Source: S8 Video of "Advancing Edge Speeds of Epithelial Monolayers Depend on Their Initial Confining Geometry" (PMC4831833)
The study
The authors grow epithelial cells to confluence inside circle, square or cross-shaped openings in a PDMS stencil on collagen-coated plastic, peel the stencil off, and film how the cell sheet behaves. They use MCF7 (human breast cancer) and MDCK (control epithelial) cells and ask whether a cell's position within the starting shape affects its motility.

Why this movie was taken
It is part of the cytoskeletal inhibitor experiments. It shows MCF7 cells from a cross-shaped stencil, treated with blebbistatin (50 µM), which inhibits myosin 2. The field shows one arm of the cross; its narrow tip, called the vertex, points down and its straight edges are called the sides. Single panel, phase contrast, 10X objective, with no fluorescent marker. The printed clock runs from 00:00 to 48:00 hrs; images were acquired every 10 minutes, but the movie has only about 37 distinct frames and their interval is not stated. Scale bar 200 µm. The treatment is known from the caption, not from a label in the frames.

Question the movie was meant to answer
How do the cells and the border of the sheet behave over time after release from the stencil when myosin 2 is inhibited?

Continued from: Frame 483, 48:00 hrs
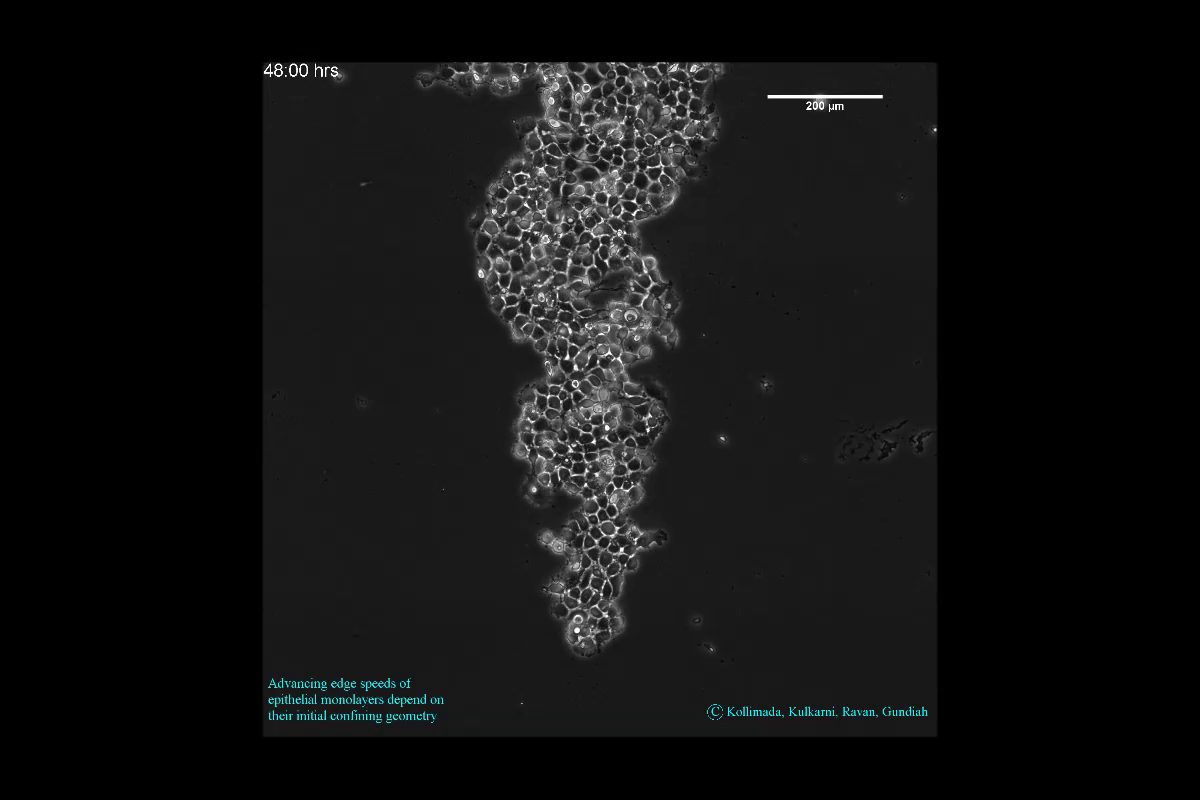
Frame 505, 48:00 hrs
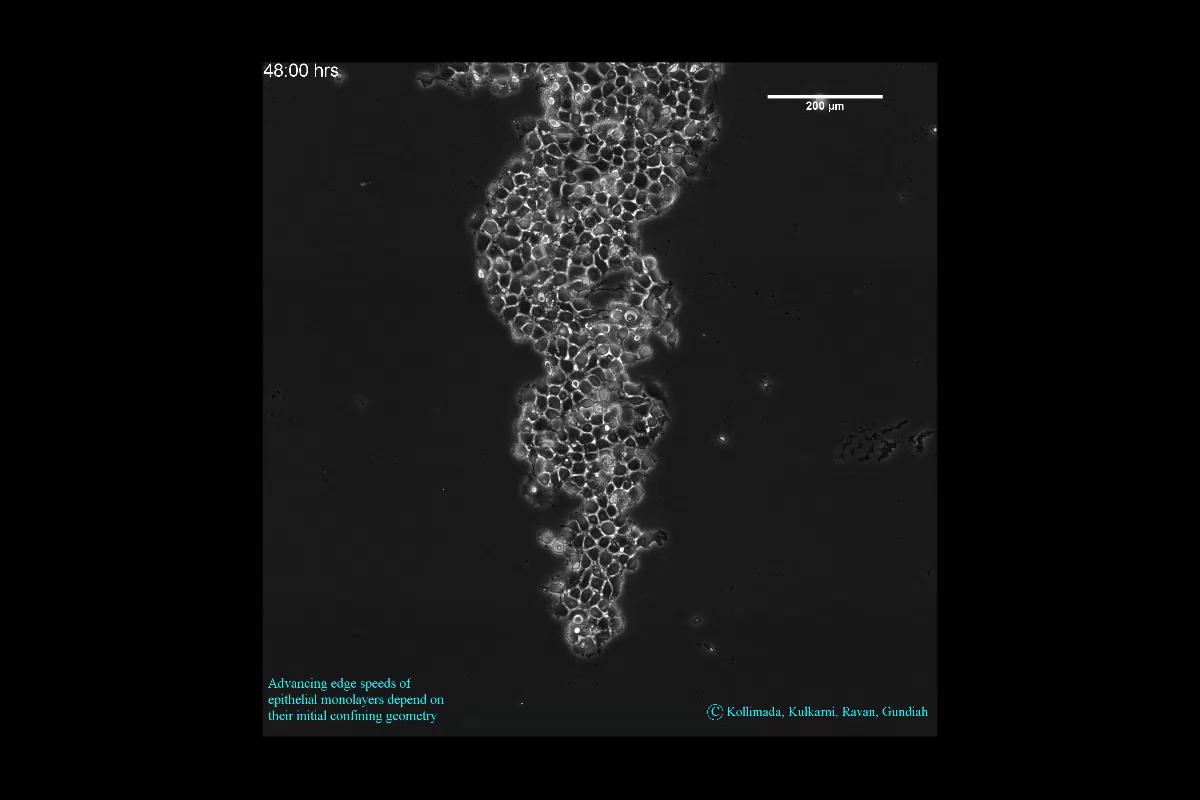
The sheet shows no new behaviour here: the clock still reads 48:00 and every cell keeps its position and shape, down to the strands crossing the internal gap and the cell reaching out near the vertex. This is the final image held, so the stillness does not mean that the cells have stopped moving or that the sheet has reached a steady state.

The endpoint therefore stands as described. Most cells remain joined in a tiled layer, the sides are lobed and still notched, and the vertex is blunt and has not advanced. Protrusion and cell contact evidently persisted through 48 hours of the experiment, but whether blebbistatin stayed fully active that long cannot be judged from these frames.

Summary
MCF7 cells spread as a joined sheet by pushing actin-driven protrusions onto collagen, while E-cadherin contacts hold neighbours together and myosin 2, here inhibited, would normally supply tension and retract cell rears. By 05:20 border cells had begun spreading along the sides. From 10:40 they advanced as separate bulges with notches between them, fed partly by crowded and piled-up cells settling into the flat layer. About three quarters of the area gain came by 21:20, and the front then slowed sharply. From 10:40 on, the cells that can be resolved kept roughly the same area, about 700 µm², while their number rose by about half, so growth came more from cells joining the layer, by settling or division, than from cells flattening ever wider. Between 16:00 and 26:40 some border cells stretched out on long, thin processes, and one broke free, which fits slow rear retraction. It had probably rejoined by 32:00, when an internal gap had also opened. From 37:20 cells filled a notch, and by 48:00 they had narrowed the gap. The basal part of the arm widened from about 160 to 330 µm, and sheet area roughly doubled, while most cells stayed tiled together. The vertex broadened and became blunt but gained no length.

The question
The movie answers this partly. After release under blebbistatin, the sheet stays mostly cohesive and its sides spread slowly, averaging just under 2 µm per hour per side near the base (00:00 to 48:00). The border becomes lobed and notched (10:40, 26:40), with cells reaching out and sometimes detaching temporarily. The vertex draws back slightly, recovers, and ends near its starting position (00:00, 40:00, 48:00), so sides and vertex behave differently in this arm. An untreated MCF7 arm from the same study (S5 Video) also widens while its vertex moves little, so the stalled vertex need not be a drug effect. That arm spreads at a similar pace for about the first day but keeps going, averaging about 3 µm per hour per side, and its border is smoother at 21:20 to 26:40, most clearly along one side, though not by 48:00. Slower late spread and a more notched border therefore fit myosin inhibition, but one arm each, with different starting shapes and no readout of drug activity, cannot establish the cause.

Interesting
1. The vertex roughly doubles in width without lengthening. Its few cells may spread sideways more readily than forward, or the tip may be absorbed by cells behind. The untreated vertex also broadens far more than it lengthens, so geometry is a likelier cause than the drug; tracking nuclei in vertices of different angles, with and without drug, would test it.

2. A cell that left the sheet travelled about 100 µm in 2 h 40 min, then probably rejoined. Neighbours may restrain a fast crawling capacity, with contact remaining adhesive. I am moderately sure of its identity; sparse labelling with frames every few minutes, plus E-cadherin imaging, would test this.

3. The internal gap opened while cells on its outer side moved outward, came close to joining the outside at 40:00, and was then narrowed while dark strands crossed it. These may be retraction fibres or cell processes that guide closure. The gap is clear, the strands' identity is a guess; membrane and actin labels, with laser cutting of strands and a death marker, would separate adhesion failure from cell loss.

